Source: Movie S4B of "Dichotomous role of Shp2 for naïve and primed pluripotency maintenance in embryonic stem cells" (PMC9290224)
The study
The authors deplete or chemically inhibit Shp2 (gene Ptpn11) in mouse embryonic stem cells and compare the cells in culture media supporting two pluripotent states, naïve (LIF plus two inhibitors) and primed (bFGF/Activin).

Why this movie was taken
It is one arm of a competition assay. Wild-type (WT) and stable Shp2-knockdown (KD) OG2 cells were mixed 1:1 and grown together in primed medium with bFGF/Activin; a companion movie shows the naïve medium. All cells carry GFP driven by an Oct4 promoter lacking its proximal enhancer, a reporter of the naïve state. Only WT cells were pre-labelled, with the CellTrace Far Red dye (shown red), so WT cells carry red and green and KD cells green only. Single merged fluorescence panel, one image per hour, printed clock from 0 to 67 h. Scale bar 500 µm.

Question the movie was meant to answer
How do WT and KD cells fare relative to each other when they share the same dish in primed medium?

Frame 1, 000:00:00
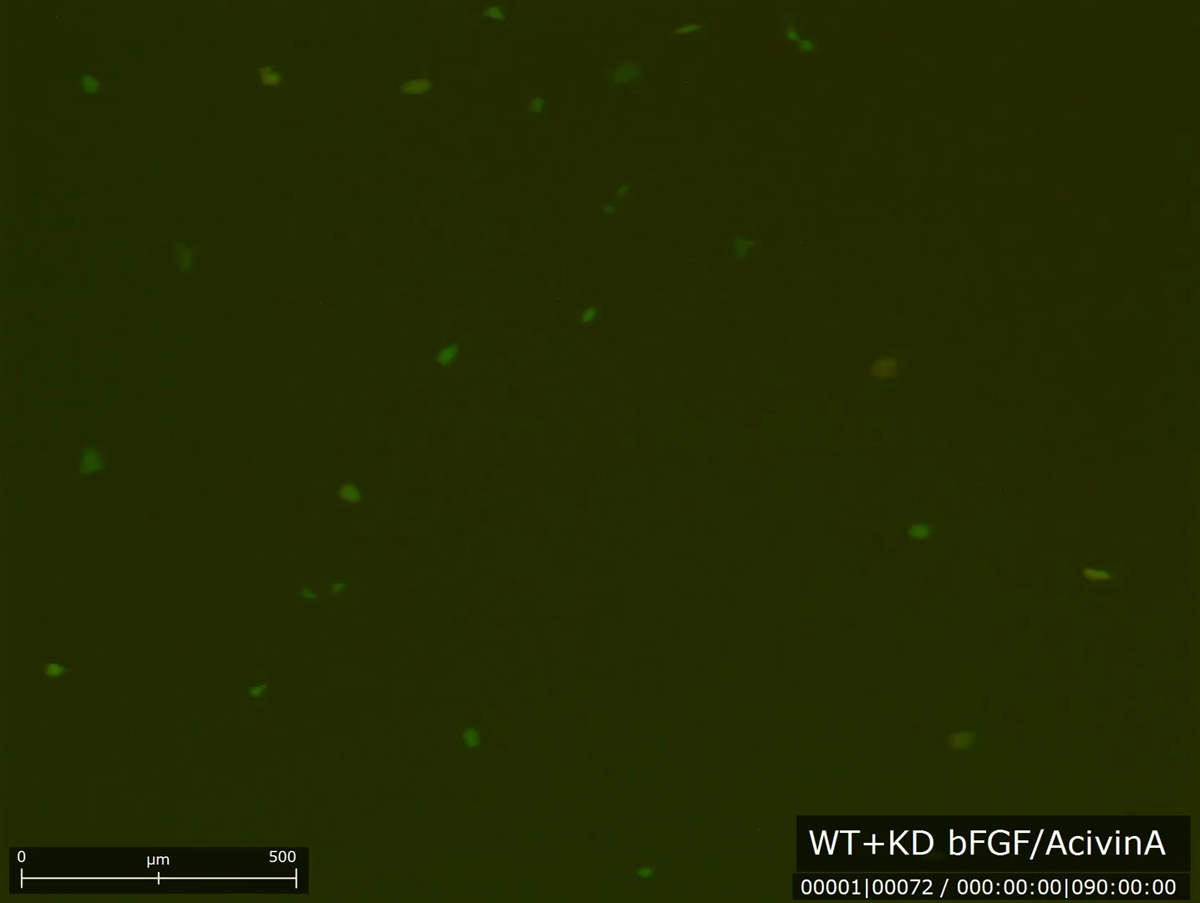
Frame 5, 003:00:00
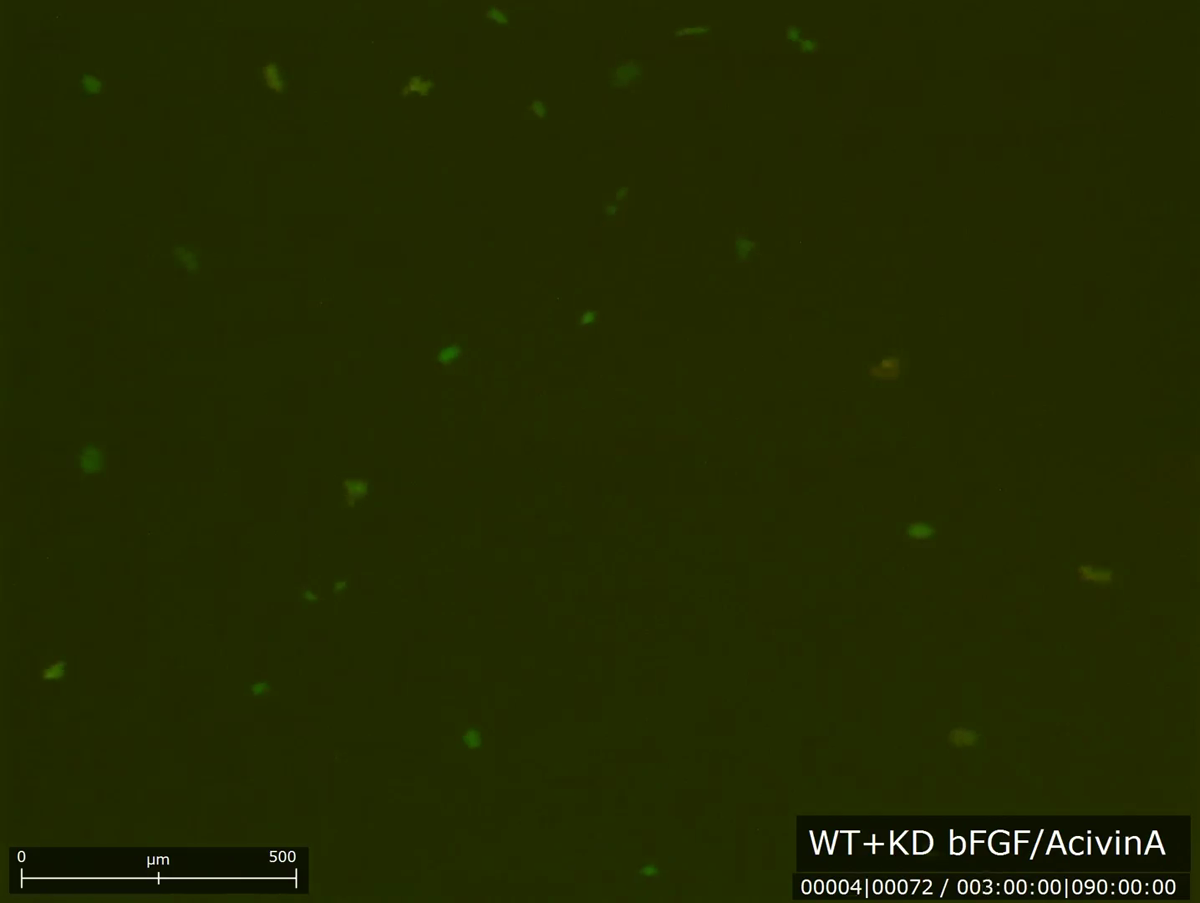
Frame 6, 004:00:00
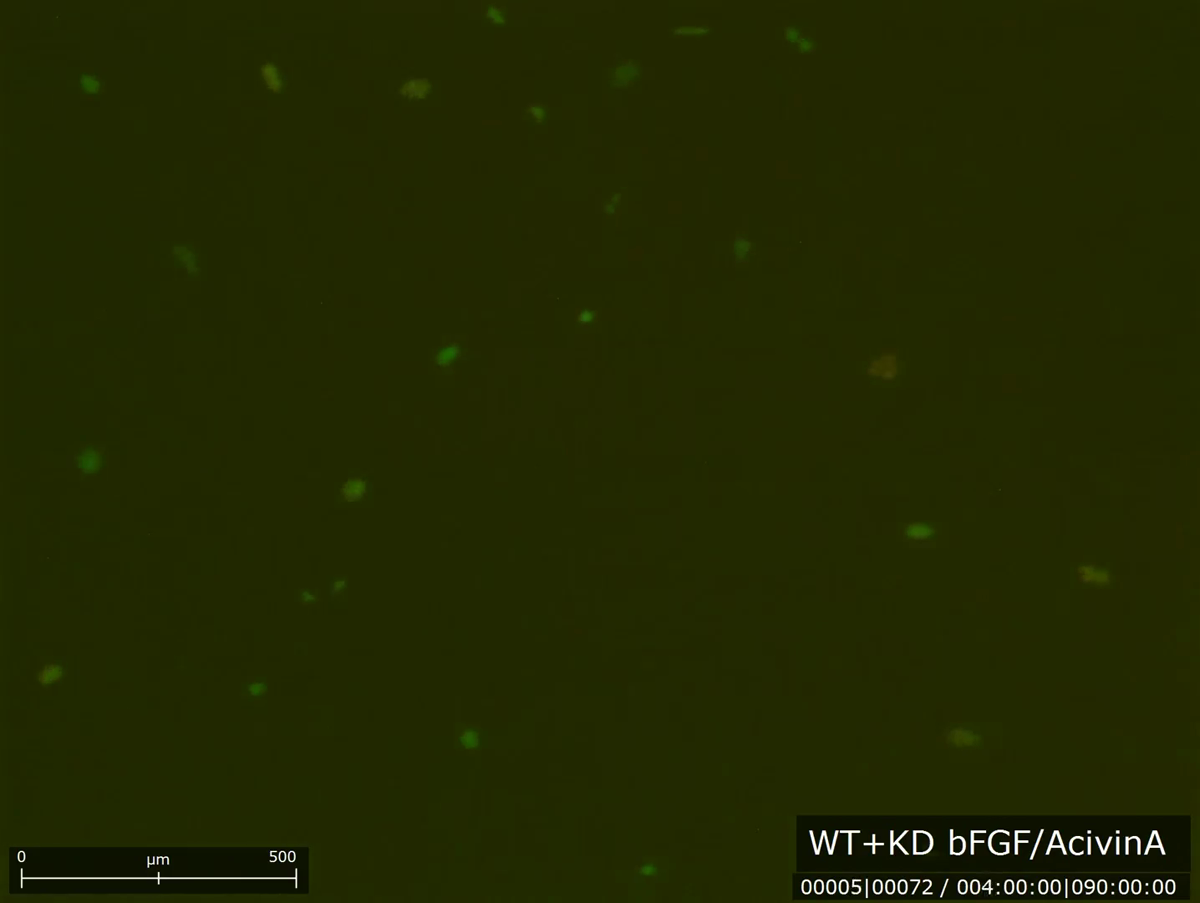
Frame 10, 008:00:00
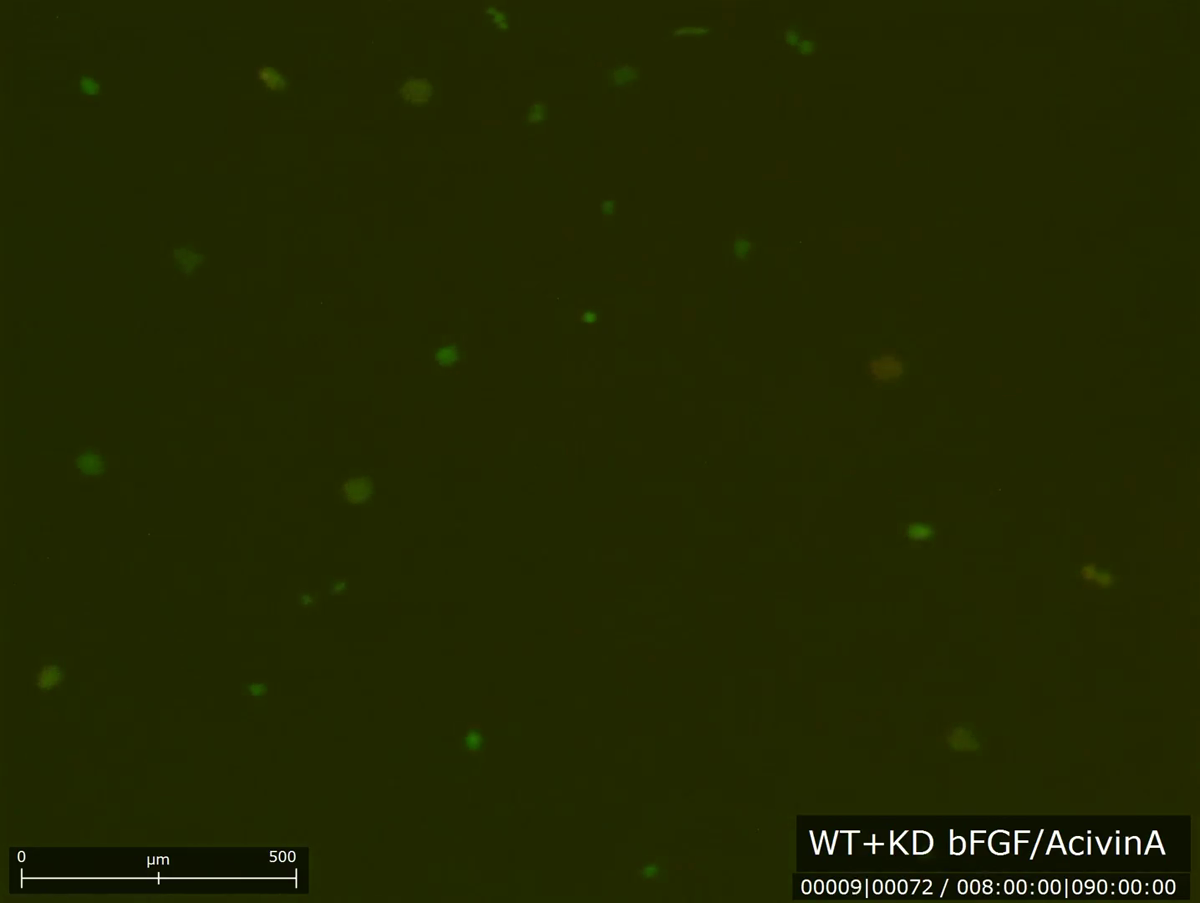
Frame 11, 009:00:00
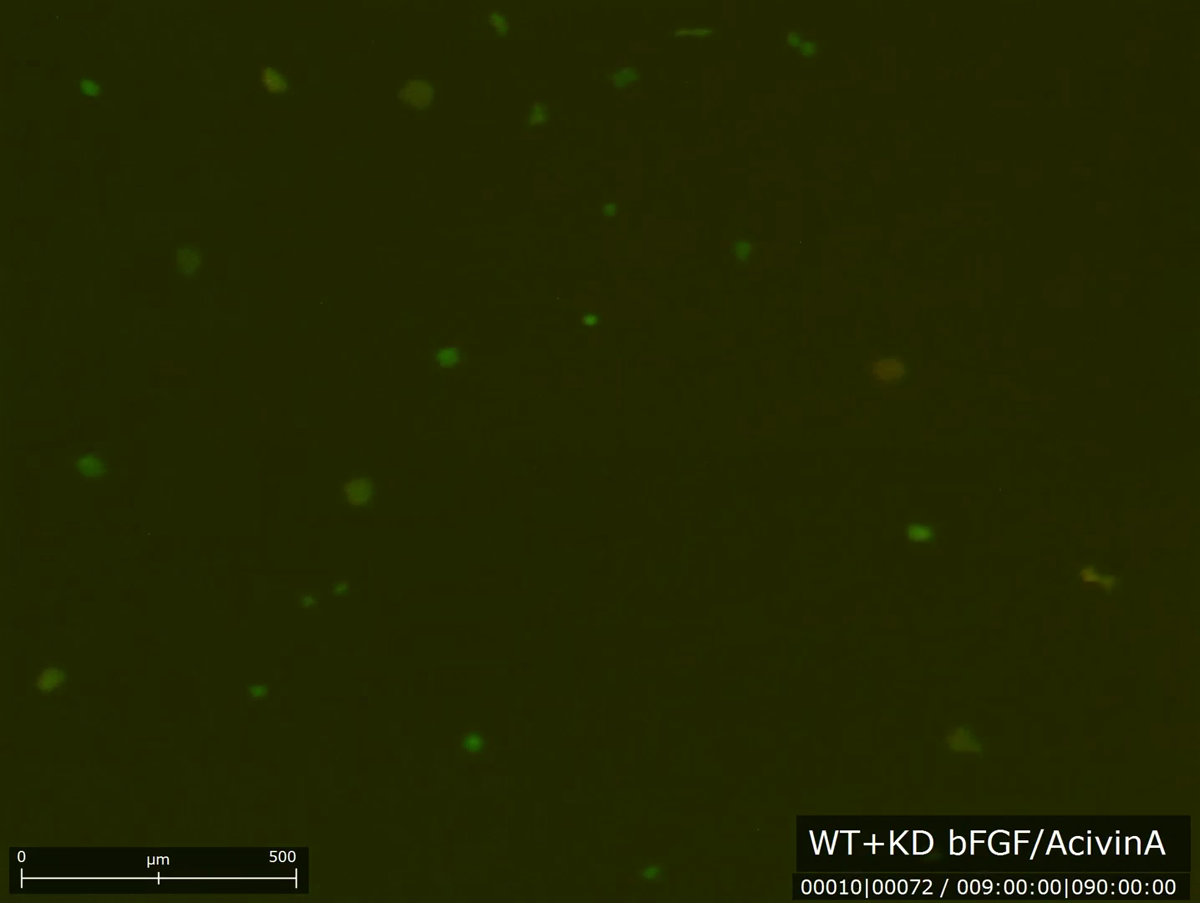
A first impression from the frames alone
A founder that starts as GFP-only becomes one of the most CellTrace-rich colonies. Through about 14 h this group looks as GFP-only as the presumed KD groups. It gains CellTrace-like signal by 18 h, is mixed by 32 h and is dominated by CellTrace from about 50 h, while also growing and scattering most vigorously. No labelled cell is seen joining it early. Either a WT founder was labelled below detection and its signal later rose, or a GFP-only cell acquired signal. This matters because genotype is then assigned by later behaviour: groups that grow are called WT, while groups lost early are called KD without the chance to reveal a label. That could inflate the apparent WT advantage.

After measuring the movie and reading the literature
Weakly red founder brightens; red label is not diluted
The "green-only" founder was faintly red from the first image, so it was probably a weakly marked wild-type cell, but the total red it displayed then rose about fifty-fold as it grew, which a dye shared out at cell division should not do.

What could not be tested comes first: there are no raw channels, no exposure values, no undyed wild-type control in red, and no Shp2 stain. The cause of the red rise and the genotype of each group are therefore inferred.

The first reader saw a founder that looked green-only for about 14 h and later became one of the reddest, most spreading colonies. The later history is right; the starting point is not. At frame 1 it is a filled red spot 5.5 grey levels above its surroundings. Over the first nine frames its red/green ratio is 0.25, against 0.03-0.11 in six green-only groups. Bright GFP hid it. The paper's own 0 h red panel shows a very dim spot there. No cell is seen joining, and red fills the colony without a lasting green-only sector. The ordinary reading is a weakly labelled wild-type founder; CellTrace Far Red starts with up to 5-fold spread.

The less ordinary part is what follows. A division dye is shared between daughters, so a colony's total should stay flat or fall. Displayed total red rises in 9 of 9 red groups here (2.4- to 54-fold; 4 of 9 by at least 12-fold) and in 7 of 7 in the naive companion movie (9- to 51-fold). The founder goes from 0.30 to 3.75 times its right-hand neighbour within the same frames, which no shared display change can do. Synthetic spots passed through video compression do not lose early red on that scale.

Evidence against must be stated. Several faintly red small groups do not gain red, one naive colony dims per area as diluting dye would, two mainly green naive groups gain faint red, and my hot-pixel gain check proved invalid. I put a cell-made red signal at about even odds, with non-quantitative display the main rival. The paper's Oct4-PE tdTomato line is a poor candidate: its whole-field red falls in LIF+2i.

Does this inflate the wild-type advantage? Not for the four groups circled in Fig. 3C, which are essentially red-free. At the margin, one early-lost group (g536, ratio 0.30) was as red relative to green as this founder and could be miscounted as knockdown by eye. How the groups behind n=26 were assigned is not described in the passages read.

Decisive tests: raw stacks with exposure metadata, undyed wild-type cells in red, swapped heritable nuclear labels, and endpoint Shp2 staining.

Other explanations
R1. True CellTrace plus changing exposure, contrast or per-frame processing (about 35%). For: no raw data; mean red rises 1.3-2x even in steadier groups; Fig. 3C red background differs between panels. Against: F/R1 reversal; g588 stays near 4-5 in red while F rises. My hot-pixel gain check FAILED: hot pixels are equal in red, green and blue, so they report brightness only and do not rule out a red gain change.
R2. Autofluorescence of spreading or differentiating WT cells (about 10%). For: red rises as GFP falls. Against: also in compact LIF+2i colonies; weak red at time zero.
R3. Oct4-PE tdTomato cells used as WT (under 5%; sub-case of B). Against: whole-field red in that line is flat in bFGF/Activin (292k to 284k) and falls in LIF+2i (436k to 118k), opposite to S4A; cell loss contributes, and it was not measured per colony.
R4. GFP-only KD cell acquired dye (about 3%). For: two mainly green S4A groups gain faint red. Against: F is red at time zero and becomes brighter than its neighbours; the four circled KD groups here and the four in S4A within the measured area stay at or near zero.
R5. WT cell joined, or mixed founder (about 5%). Against: none seen; a two-cell founder below resolution cannot be excluded.
R1, R2 and B compete for the rise; R4 and R5 compete with A.

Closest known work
Nearest opened paper: PMC6446909. CellTrace Far Red begins as a broad undivided peak, up to 5-fold, and division dyes halve per division; CFSE is described as not passed to neighbours because it binds covalently. Same: uneven starting label, which makes F's weak start ordinary. Differs: lymphocytes by flow cytometry, dye falling. Left as new: displayed red totals rise instead of being conserved in this paper's two co-culture movies.
PMC9290224 (opened): the source; shows the field, does not discuss red over time.
Abstracts seen in search only, not opened: PMC13030966 and PMC10353338 (MitoTracker and DiI reach unlabelled cells; other dyes, and transfer is not what is seen here); PMC2655646 (Shp2 loss impairs ESC differentiation; no label competition).

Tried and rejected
GFP bleed-through: green-only S4A colonies at green 110-130 have red near 0. Common gain: same-frame F/R1 and F/g588 comparisons. Compression: synthetic spots; MPEG-4 can leak green into red, but in-movie green-only controls bound that leak below F. Hot pixels as a red-gain reference: rejected as invalid. S4A measurement in a check: regions misplaced, replaced by a check. Saturation: S4A red maximum 165 in the frames sampled. Repeated frames: 1-2 near duplicates; background jumps at f27 and f53 are in green. Chimeric founder: no green-only sector.

